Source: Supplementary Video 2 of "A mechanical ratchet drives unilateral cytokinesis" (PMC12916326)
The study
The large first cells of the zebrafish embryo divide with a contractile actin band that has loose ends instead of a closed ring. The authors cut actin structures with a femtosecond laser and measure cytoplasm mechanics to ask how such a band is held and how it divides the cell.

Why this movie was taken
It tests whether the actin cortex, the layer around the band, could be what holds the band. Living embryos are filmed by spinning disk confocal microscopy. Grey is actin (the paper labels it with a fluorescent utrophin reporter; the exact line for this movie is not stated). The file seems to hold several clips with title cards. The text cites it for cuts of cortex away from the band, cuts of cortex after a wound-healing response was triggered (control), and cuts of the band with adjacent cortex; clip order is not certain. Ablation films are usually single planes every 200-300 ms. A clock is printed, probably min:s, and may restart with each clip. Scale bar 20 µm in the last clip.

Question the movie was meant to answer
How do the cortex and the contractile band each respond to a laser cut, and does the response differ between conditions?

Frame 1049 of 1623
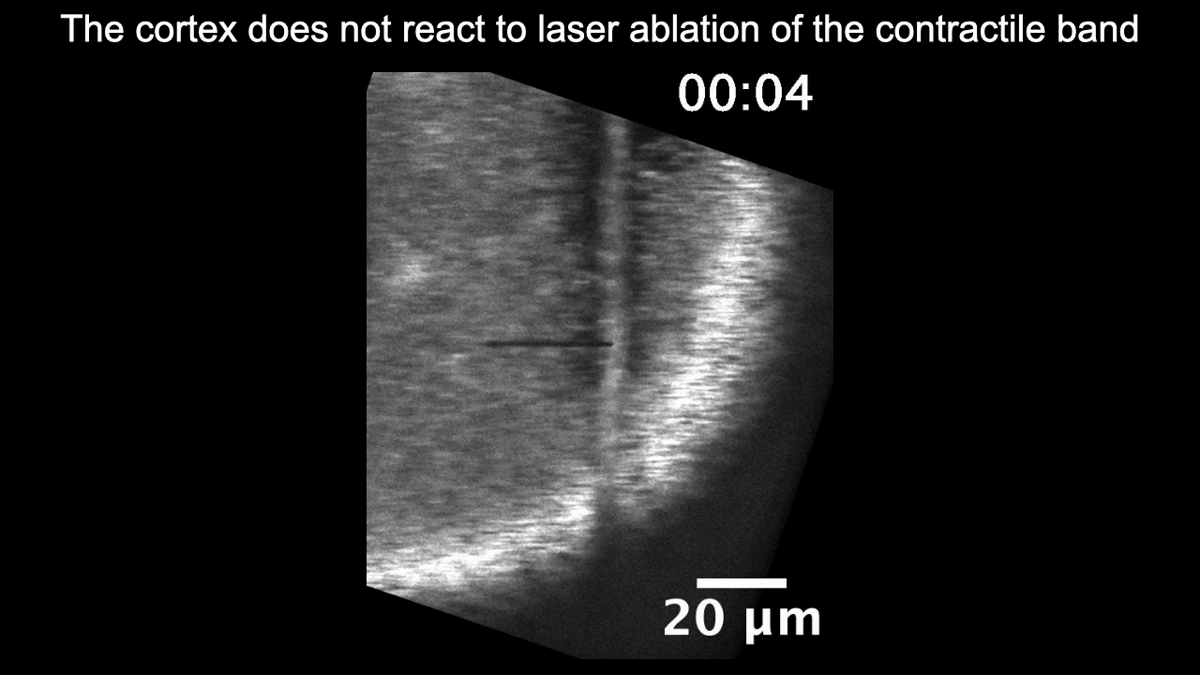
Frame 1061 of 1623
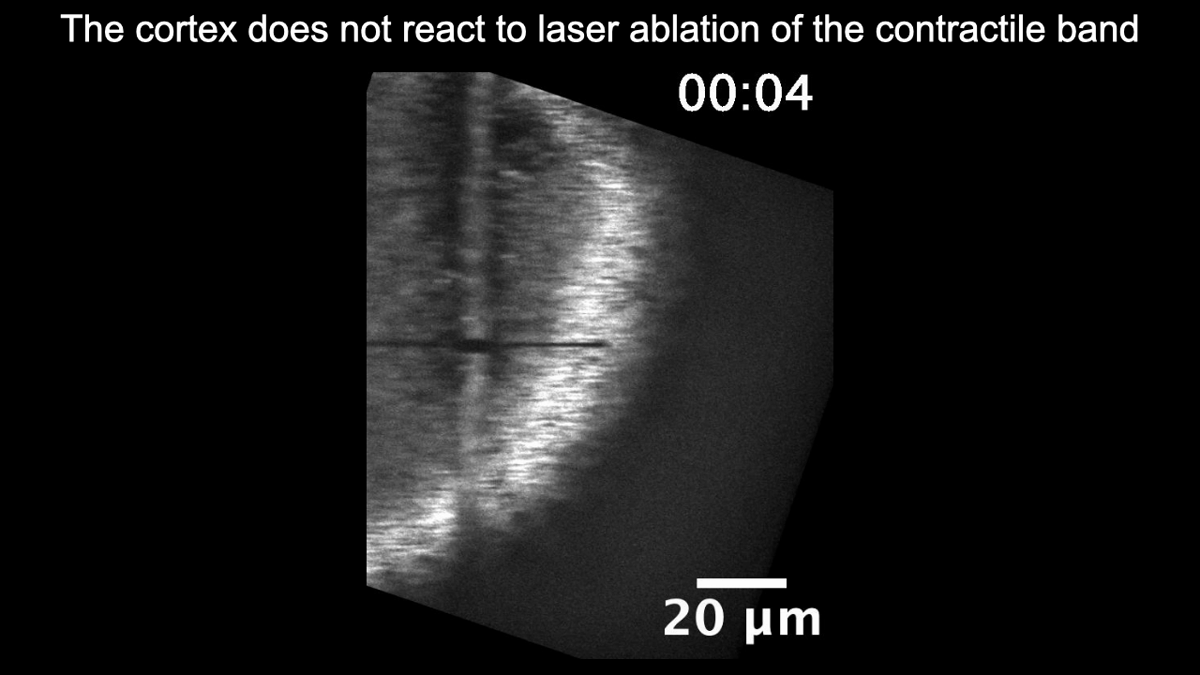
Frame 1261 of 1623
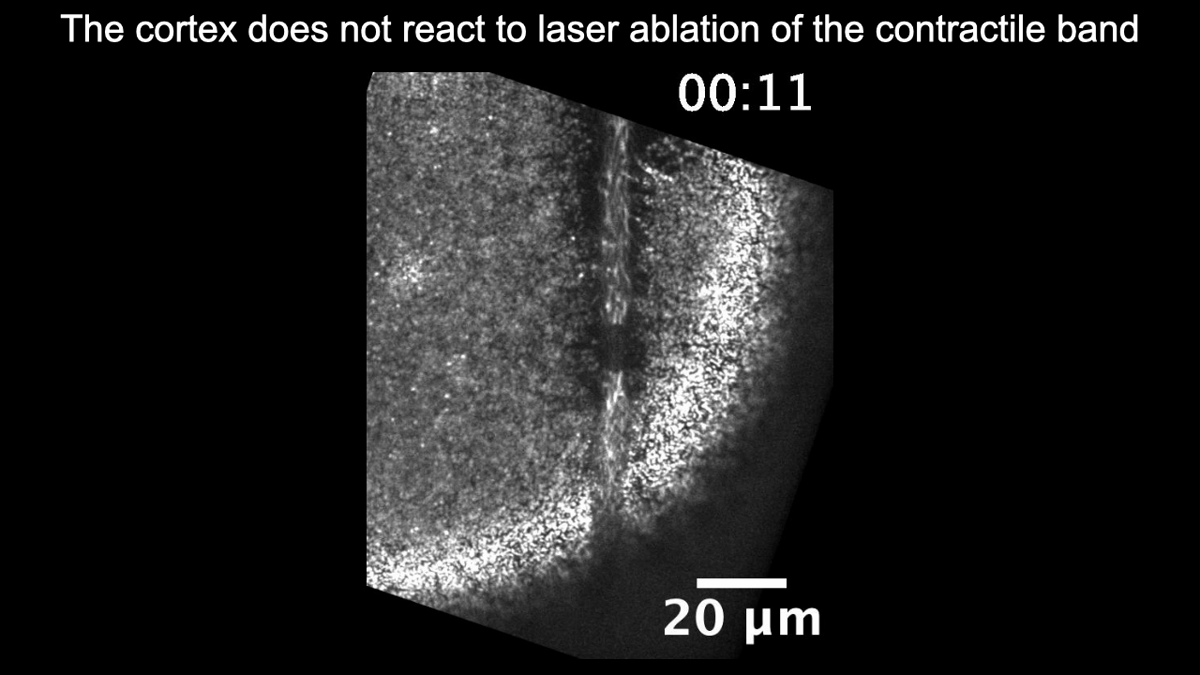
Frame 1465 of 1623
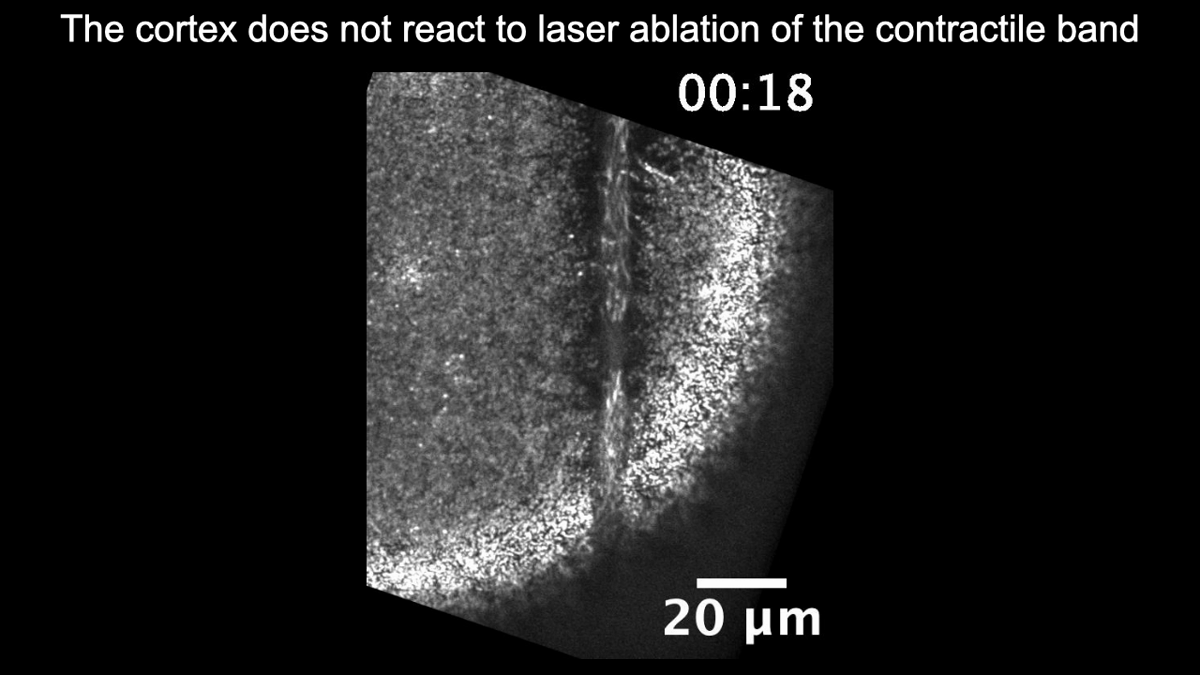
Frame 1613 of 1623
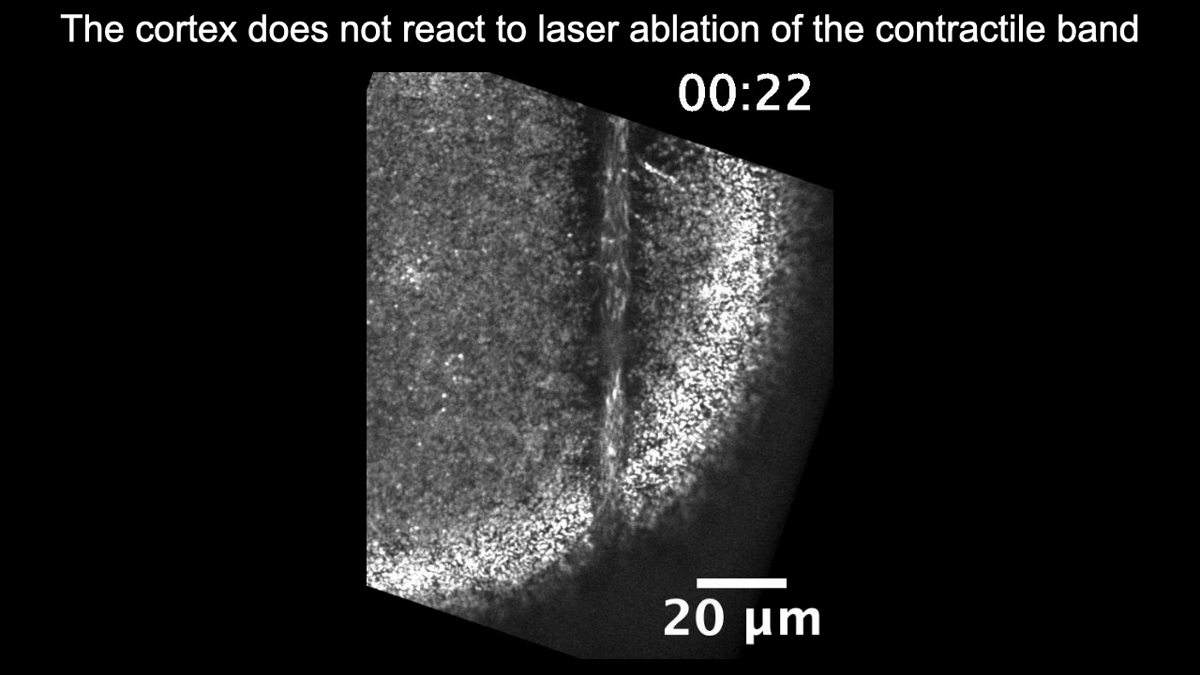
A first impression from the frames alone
The cut opens a hole wider than the band, but actin returns first along the band's own track. Seen: soon after severing, the dark opening is rounded and extends sideways beyond the band. From about 00:08 a diffuse signal fills a strip of roughly band width between the ends, while the lateral pockets stay darker for longer. The ends stay about 11 µm apart and no aligned bundles clearly span the gap. Inference: a membrane or cytoplasmic furrow cue, such as active RhoA, may outlast the actin it organises, so position is remembered separately from tension. Signal from band material below the focal plane is an alternative.

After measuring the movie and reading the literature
Cut actin band refills along its own track
In four of five filmed cuts of the dividing zebrafish egg's actin band, actin came back along the old band line, healing the paper already reports; whether the actin-poor sides truly heal more slowly differs from flank to flank.

When the actin band of the first zebrafish division is cut, its ends spring apart and then nearly stop. The first reader saw that the hole is wider than the band and that actin returns along the band's line while the sides stay dark, and proposed that a furrow signal remembers position after tension is gone.

What is untested comes first. These are single-plane actin films with no signalling marker, so neither the cue nor the source of the actin can be tested here.

The sight itself largely holds. The ends separate to about 11 µm within 8 s and the dark area is 10-11 µm wide, against a 4.2 µm band. Actin starts rising at 3-5 s, earlier than stated, and reaches a third of its former value by 18 s. It rises evenly along the gap and in a strip 4.0-4.4 µm wide, equal to the band. Refill appears in four of five full-width cuts: this clip, Video 9 and two of three embryos in Video 3, one of them faintly. The fifth hardly refills in 20 s.

The dark sides need more care. Aligning frames from before the cut shows that they were already dim, about 60 grey levels against 150. This is the low-actin zone that the paper plots. Scaled to what each lost, the band regained 0.33, the left flank 0.53 and the right 0.25. In Video 9 the right flank regained nothing while the track reached 0.83 of its former level. So, of three usable flanks, one outdid the band, one fell slightly behind and one did not recover. Uncut flank stretches also drift widely (0.33-1.04 of pre-cut). A genuine preference for the track is neither shown nor excluded.

The likely account is ordinary healing in place, within an existing pattern of band and depleted edges. A steadily glowing uncut deeper band is unlikely, because the hole is at background for two seconds, but material rising into focus and supply from the dimming stumps remain possible.

The paper reports the healing within 10-15 s and plots it in Fig. 1e and Supplementary Fig. 1h. Supplementary Fig. 5c shows the Video 9 hole and its refill. It does not compare track with flanks. In human cells, cut equatorial cortex also repairs and local polymerisation is favoured.

A lasting cue remains sensible but inferred. What is left as new is small: the even, band-wide shape of the refill and one embryo that failed to show it.

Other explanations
1. Uncut deeper band as a steady glow: unlikely (10%). The hole is flat and at background across the track at 0.2-2 s (28-33). Material moving up into focus over 5-18 s is not excluded.

2. Material supplied from the stumps: 15%. Stumps dim from about 120 to 83-101, which fits some contribution; no front advances along the gap.

3. Bleach recovery: unlikely as main cause, since the ends recoil and the space opens. Intact band lost about 5%, though other flank windows changed more.

4. Pockets look dark only because they were the depleted zone: explains much of the grey-level contrast in the main clip (33 levels gained against 8 and 5), but not the absent regain in Video 9. About 55% as the whole account.

5. Lasting furrow cue (active RhoA or microtubule overlap): compatible with 4 of 5 cuts, untested; shape or membrane left by the furrow would give the same picture.

6. Cortex moving sideways or out of focus as the cut relaxes: can alter flank values, particularly in Video 9, where surface wrinkles relax near the cut.

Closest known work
PMC12916326 (source; opened): same healing, plotted inside the track. Left as new: only the description that refill is flat along the gap and band-wide, the flank comparison (inconclusive), and one Video 3 cut with almost no refill.

PMC5673306 (human cells; opened): cut equatorial cortex repaired and furrowing resumed in 8 of 12 cells; bleached actin recovered evenly without lateral flow, and the authors favour local polymerisation. Differs: wide cortex, no track-versus-flank comparison.

PMC4905281 (Rho zone review; abstract only): static furrow Rho zone, no cutting.

Contractile-ring gap repair in C. elegans is recalled from memory; searches did not return it and the one PMC number tried was not in the open collection. A lead only.

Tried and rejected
My first claim that pockets are not slower once scaled to their start: narrowed, because the main right flank (0.25 against 0.33) and Video 9 right flank (no regain) go against it. Gaussian width of 6 µm: replaced by half-height width. Two automatic width fits failed and are not used: main at 6.0 s, which picked a flank spot, and Video 9 fill, which hit the window edge. Video 9 left flank: not darkened by the cut and brightens to 1.9 times, so not usable. Video 3 widths may be reduced by display contrast. First background patch lay near the scale bar and was replaced. Cortex cut line: too narrow for a fair rate comparison. Bleaching, splicing and a visible front from the stumps: not found as causes.

